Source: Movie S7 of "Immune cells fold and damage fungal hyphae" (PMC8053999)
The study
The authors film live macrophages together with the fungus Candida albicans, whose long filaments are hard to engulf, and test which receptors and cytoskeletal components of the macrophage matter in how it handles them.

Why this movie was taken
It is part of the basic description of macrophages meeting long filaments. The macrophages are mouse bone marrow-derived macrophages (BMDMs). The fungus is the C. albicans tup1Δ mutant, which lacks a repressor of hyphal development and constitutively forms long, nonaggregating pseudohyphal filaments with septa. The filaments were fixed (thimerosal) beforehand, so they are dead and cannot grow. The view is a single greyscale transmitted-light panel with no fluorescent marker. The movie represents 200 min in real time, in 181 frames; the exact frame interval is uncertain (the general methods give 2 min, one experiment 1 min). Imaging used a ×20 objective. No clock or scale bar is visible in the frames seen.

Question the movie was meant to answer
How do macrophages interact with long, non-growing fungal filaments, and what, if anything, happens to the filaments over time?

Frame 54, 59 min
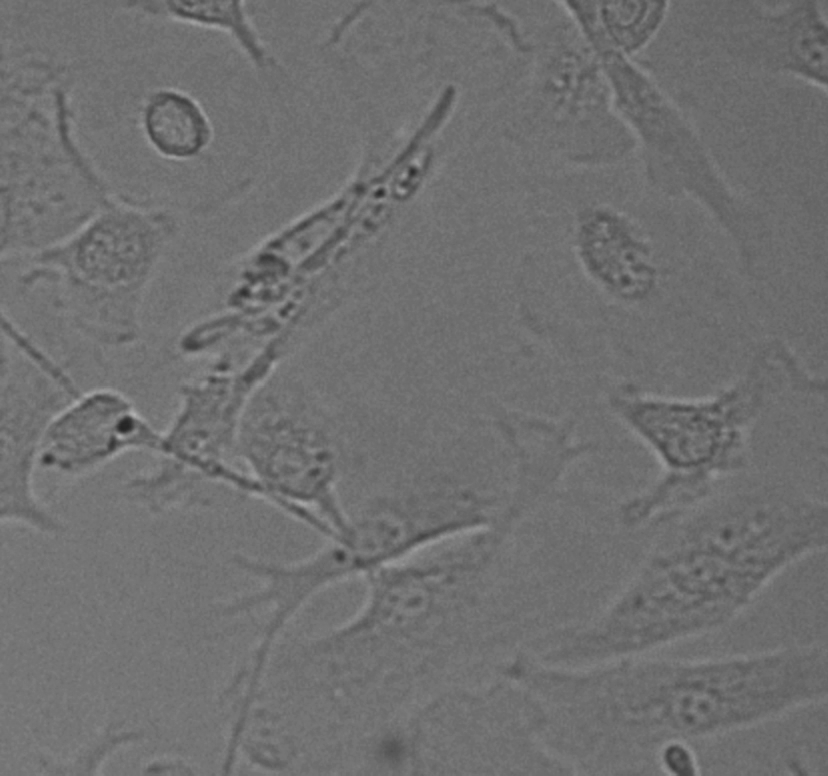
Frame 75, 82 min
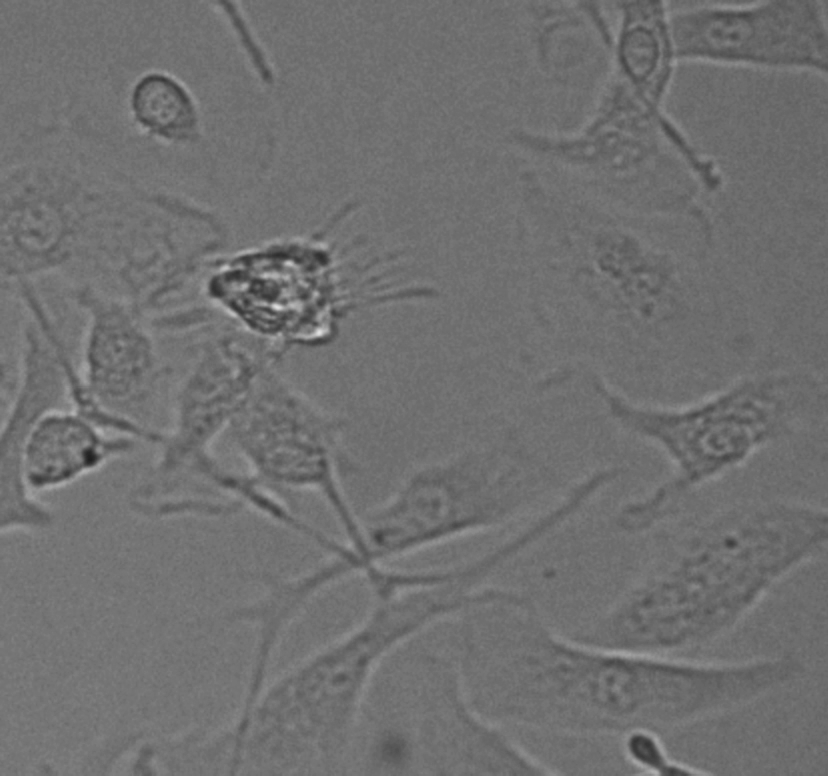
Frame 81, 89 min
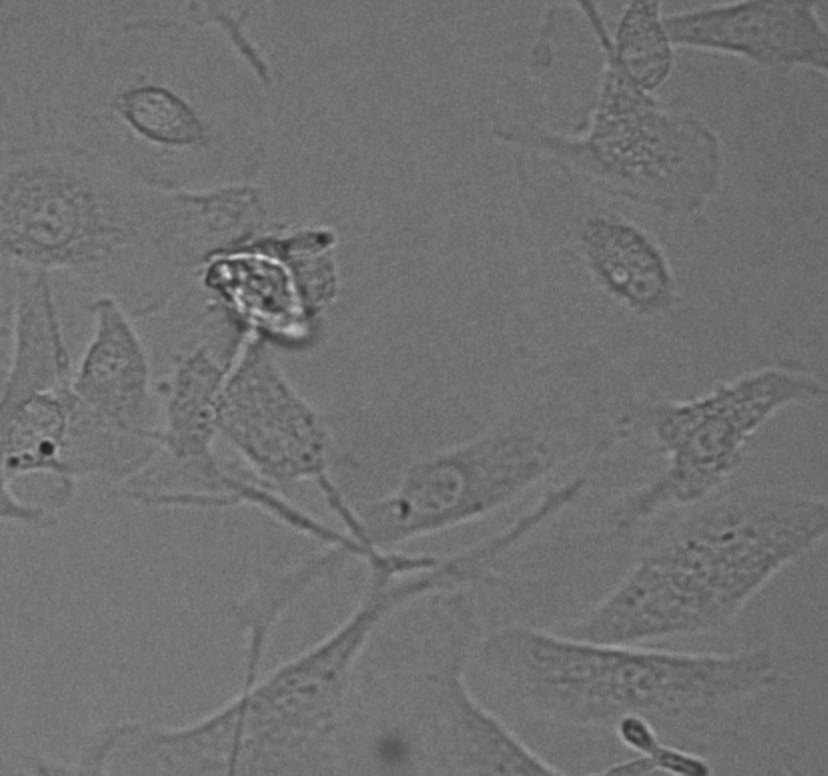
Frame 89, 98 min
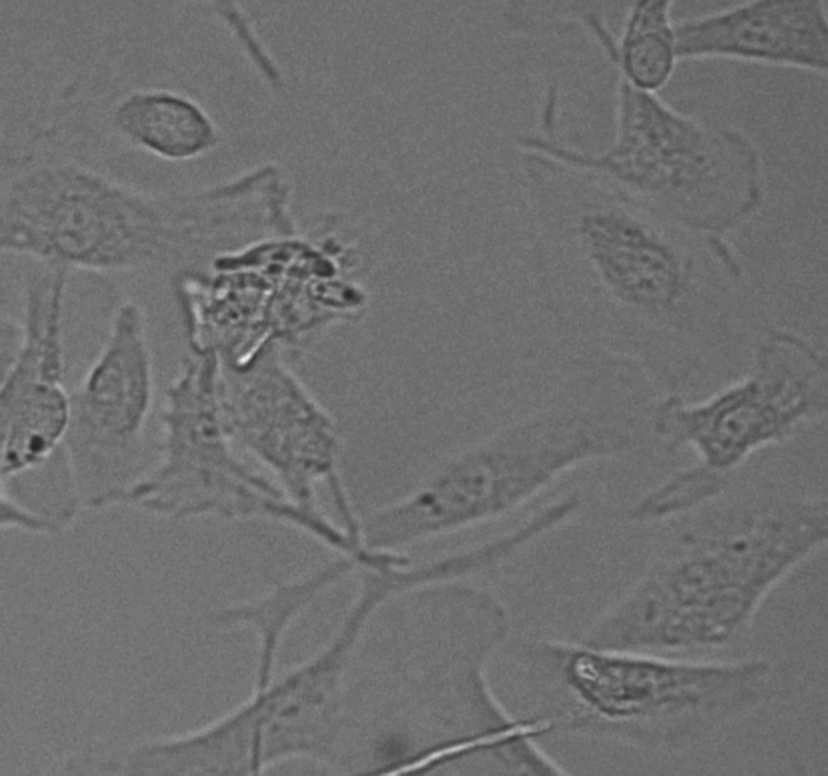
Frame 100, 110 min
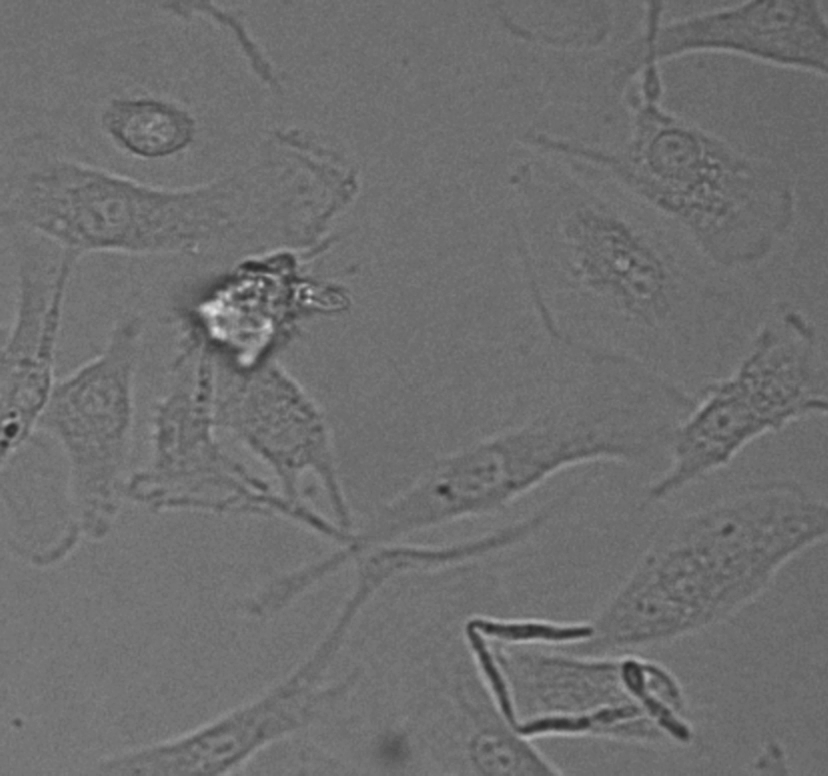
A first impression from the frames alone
One macrophage bundles two long filaments and collapses them together into a refractile ball. Seen: the cell is stretched along a bundle several cell widths long until about 68 min. The bundle is kinked into separate prongs at 73 min and packed in a compact bright body by 80–82 min, with radiating fibres left where the cell had extended. This repeats folding in a separate cell and shows that two filaments can be taken at once. Inference: aligning them side by side first may let one contraction fold both. Breakage during the collapse cannot be excluded.

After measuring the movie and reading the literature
Macrophage folds one filament while holding a second
A macrophage holding two dead fungal filaments side by side folded one of them shut without shortening it and then balled up, but the second was also held by a neighbouring cell, and whether it folded or broke cannot be read.

What cannot be tested comes first. The finding needs both filaments to be followed into the ball, and this single grey plane allows that for one of two. It also needs evidence that lying side by side helps folding, which one event cannot give.

The macrophage at left does meet two long dead filaments. A, with a side bud, lies within it. B, with an oval end, stretches from it into a second macrophage below. For about 18 min, frames 46 to 62, A and the upper part of B run nearly parallel. The bundle is real, but two cells share it.

A then folds cleanly. Its angle closes from 126 to 5 degrees over frames 64 to 68, about four and a half minutes, while its traced length stays at 369-376 px against 372 px at the start. Random tracing error of 4 px changes the final angle only between 1 and 11 degrees, and length by 6-10 px. A crack at the hinge could still escape notice. The cell next draws in the base of A and becomes a bright compact body with thin fibres around it.

B is the weak point. Its straight link to the oval end gives contrast 8.8 at frame 46, but only about 4 by frames 66-67, against 24-39 for its visible shaft and 1.2-1.3 for background. B may have bent, broken or become hidden, and it may have done so while A folded. Against my tracing, B measured 450 px at frame 46 instead of 423-432. I therefore claim neither an order nor joint folding. The ball is also temporary: the oval end emerges at frame 81, and the cell is stretched out at the end.

Bundling is not needed for folding. In 3 of 3 other cells examined, folding began without it: lone filaments in S6 and at the bottom of this movie, and two hyphae about 60 degrees apart in S5. Whether bundling assists remains untested. Force from actin and myosin is an inference from the paper's inhibitor data.

The paper's S5 legend already reports two hyphae folded in one macrophage, and its S7 legend says these cells trap and phagocytose filaments. Related work covers hyphal folding and bending of inert fibres. What remains new is a description of one event: a filament held by two cells, a length-conserving hairpin in its partner, and later reopening. This is a further example of a known behaviour.

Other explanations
1. One contraction deforms both filaments together because they are bundled: joint deformation about 30%; that bundling assists it about 10%. For: alignment came first and B's straight link is unreadable by f66-67. Against the assisting role: 3 of 3 comparison cells folded without prior bundling. B's shaft still runs out into the lower cell at f68.
2. B broke at the neck of its oval end or mid-shaft: about 35%. For: lost link, apparent shaft end at f65, later swinging of the oval end, and severing at the yeast-hypha junction in the S9 legend. Against: no separation is seen. Compatible with the best reading.
3. A cracked or broke at its hinge: about 10%. For: closure to 5 degrees. Against: arms stay joined at the apex in f65-70 and length is kept; a crack cannot be seen at this resolution.
4. Pull by the second macrophage bends A: about 10%. Against: that cell is seen on B, not A.
5. Focus or jitter artefact: under 3%. The bend is measured within frames and closes progressively over five.

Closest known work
Nearest: PMC8053999 (source, opened). Same: folding of the same filaments by the same cell type, and two hyphae folded in one macrophage (S5 legend). Left as new: only the description of this event (filament held by two cells, length-conserving hairpin, later reopening).
- PMC10581180 (opened by keyword; only abstract-level passages returned): hyphal folding with Cx43 and actin rings; no bundle in what I read.
- PMC11482207 (opened, keyword passages): cites folding and septal fracture; studies swelling.
- PMC5897098 (opened, keyword passages): partly engulfed hyphae in actin cuffs lasting at least 90 min without contracting; here the cell does retract.
- PMC12998087 (abstract; opened by keyword, which returned only a reference-list hit): macrophages bend long flexible inert fibres.

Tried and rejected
- My first version claimed A folded before B. Dropped: B's straight link is also lost by f66-67, so the order is unknown.
- Tracing B through f64-76: continuity with the oval end not established.
- Brightness as a sole measure of compaction: rejected; it also tracks height, and stays at 0.0095 at f178 when the cell is lengthening.
- Cumulative stage registration: rejected; it wanders to 73 px by f181 as cells move.
- Jitter as cause of the kink: rejected.
- Bundling as a necessary step: rejected by 3 of 3 comparison cells.

